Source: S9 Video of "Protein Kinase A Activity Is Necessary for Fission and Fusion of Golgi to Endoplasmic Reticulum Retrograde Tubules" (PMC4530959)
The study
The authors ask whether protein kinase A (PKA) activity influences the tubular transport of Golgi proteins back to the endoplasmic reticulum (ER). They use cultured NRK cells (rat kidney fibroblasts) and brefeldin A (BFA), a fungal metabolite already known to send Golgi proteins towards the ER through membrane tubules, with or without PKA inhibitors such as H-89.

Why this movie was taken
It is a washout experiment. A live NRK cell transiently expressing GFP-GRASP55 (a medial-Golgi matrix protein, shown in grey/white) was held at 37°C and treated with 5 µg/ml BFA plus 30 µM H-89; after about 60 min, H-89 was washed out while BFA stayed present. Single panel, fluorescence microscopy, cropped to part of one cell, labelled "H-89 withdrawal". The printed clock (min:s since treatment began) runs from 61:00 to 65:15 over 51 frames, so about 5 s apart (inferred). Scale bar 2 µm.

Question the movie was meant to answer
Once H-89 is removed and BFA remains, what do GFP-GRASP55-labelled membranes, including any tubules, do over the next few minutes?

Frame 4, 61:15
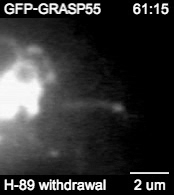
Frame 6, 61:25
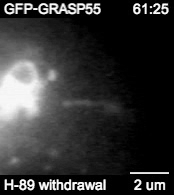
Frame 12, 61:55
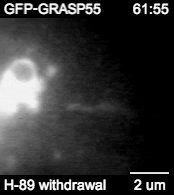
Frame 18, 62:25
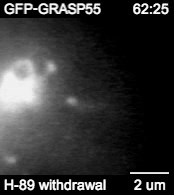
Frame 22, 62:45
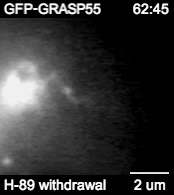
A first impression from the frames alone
Slackened tubule collapses within about one frame, with different fates for its two halves. Frames: the tubule's inner half is wavy at 62:00. By 62:10 it is a compact GFP-GRASP55 body, while the outer half leaves only a faint patch or tail. The ring is sharp again at 62:15 without the tubule returning, so focus alone does not explain it. Established knowledge: thin membrane tubules need a pulling force or scaffold to stay extended. Inference: the outer anchor or motor let go and the inner half recoiled, while the outer half was severed, fused with the ER or left the focal plane. A split fate within one tubule is more specific than simple retraction, and could be a local fission or fusion event following H-89 removal.

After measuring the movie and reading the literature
A cut Golgi tubule balls up, unevenly focused
In one movie, the inner end of a detached Golgi tubule drew into a compact blob within about five seconds, while its already blurred outer part faded over the next minute, and the images cannot tell whether the outer part was cut off, absorbed or simply out of focus.

Two needed tests cannot be run here: depth imaging with an ER marker, to separate cutting, fusion and defocus; and collapse rates with and without H-89. So the cause is untested, and all that follows is one tubule in one cell.

Golgi tubules made by brefeldin A accumulate when PKA is inhibited. This movie follows a detached tubule after H-89 washout. The first reader saw it collapse within about a frame, with different fates for its halves.

The inner collapse is real (1 of 1). A wavy segment at 62:05 is a 0.9 x 0.7 um body at 62:10. Its signal is about the same before and after by two background methods, and the nearby ring is no blurrier.

The split fate is not established. The outer half was already broader than the inner from about 61:20. Between 61:15 and 61:40 its peak more than halved while its integrated signal held, as defocus gives. It shows no one-frame loss at the collapse (3 of 3 boxes). A gap appears between body and patch at 62:10-62:15, but an equally weak bridge at 61:35 had recovered. A tail joins the body at 62:25-62:30, and processes reappear on both sides at 63:15-63:25, so there was brief partial re-extension before a stable spot formed.

Some measurements go against my reading. Over four-frame averages the outer decline is relatively steep around the collapse (rank 2-6 of 19), steepest about 10 s later. And the body later gains only 1.8-2.6k while the outer box loses about 5.7k, so under half of the outer signal is found in the body. Some was lost, bleached, out of focus or elsewhere. I favour one tubule partly out of focus (55%), with real loss (20%) and a local cut (15%) open.

H-89 removal is not shown as the trigger. With H-89 re-added, one S10 tubule shrinks to a spot in about 35 s; with H-89 present, one attached S4 tubule retracts in about 100 s. Rates were not compared. A split fate was seen in 0 of 5 other movies, three only sampled.

The paper already reports this tubule's shortening and final collapse into a stable spot, and collapse with re-emergence after H-89 re-addition, and retraction with inhibitor present. Its figure skips 62:05-63:10. What remains is timing detail in one tubule. Photometry is limited by a saturated Golgi and probable display rescaling. Low interest.

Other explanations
1. Outer membrane really lost, by ER fusion or dispersal of GRASP55 (about 20%). For: signal falls to the null and under half appears in the body. Against: no ER marker; defocus and bleaching are not excluded; the paper places GRASP proteins at ER exit sites rather than throughout the ER.
2. Local cut between the halves at f14-15 (about 15%). For: weak gap in f15-16, steeper decline just after. Against: an equally deep gap at f7-8 recovered; tail joined in f18-19, though this could be a new process from the body.
3. Pure focus change mimicking the inner collapse (about 5%). Against: ring not blurrier, inner signal roughly kept.
4. Anything else, including overlap of separate carriers (about 5%).
Separate question, H-89 removal as specific trigger: not tested. Compaction in kind also occurs with H-89 re-added: in S10 one tubule shrinks to a spot over about 35 s (f144-151), and a compact object gives a tubule within about 10 s (f137-139; crowded, neighbours may add to the 2.3 to 4.0 um lengths). In S4, with H-89 present, one attached tubule retracts over about 100 s (f25-35, 10 s frames). Rates were not compared.

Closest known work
PMC4530959 (opened; the source, nearest): the same tubule, its shortening and its collapse to a stable spot; collapse and re-emergence with H-89 re-added. Left as new: only the detail that the inner part compacts in one 5 s interval and that a separately blurred outer part fades later, in n = 1.
PMC4021352 (opened in passages): motors control shape and motility of ER-to-Golgi carriers, and tension aids scission. Same general idea of force on tubules; different direction, cargo and treatment; no such collapse in the passages read.
PMC4945875 (not opened, abstract opening): BARS and Golgi fission, machinery only.
PMC4213061 (not opened, abstract opening): PLD2 and Golgi tubule formation, not collapse.

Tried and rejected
Wide-band kymograph sum: background biased by the Golgi halo, so replaced by checks. My earlier reading that the outer half fades with no relation to the collapse was narrowed: a check shows no one-frame step but a relatively steep four-frame decline. My earlier reading that the outer material is drawn into the body was weakened: recovery is under half. Body tracking at f20-21 failed. Inner-box photometry after f15 is unreliable. S4 retraction time corrected to about 100 s. Searches for the earlier matrix-protein tubule paper and the classic BFA tubule paper did not return them, so they are not relied on.

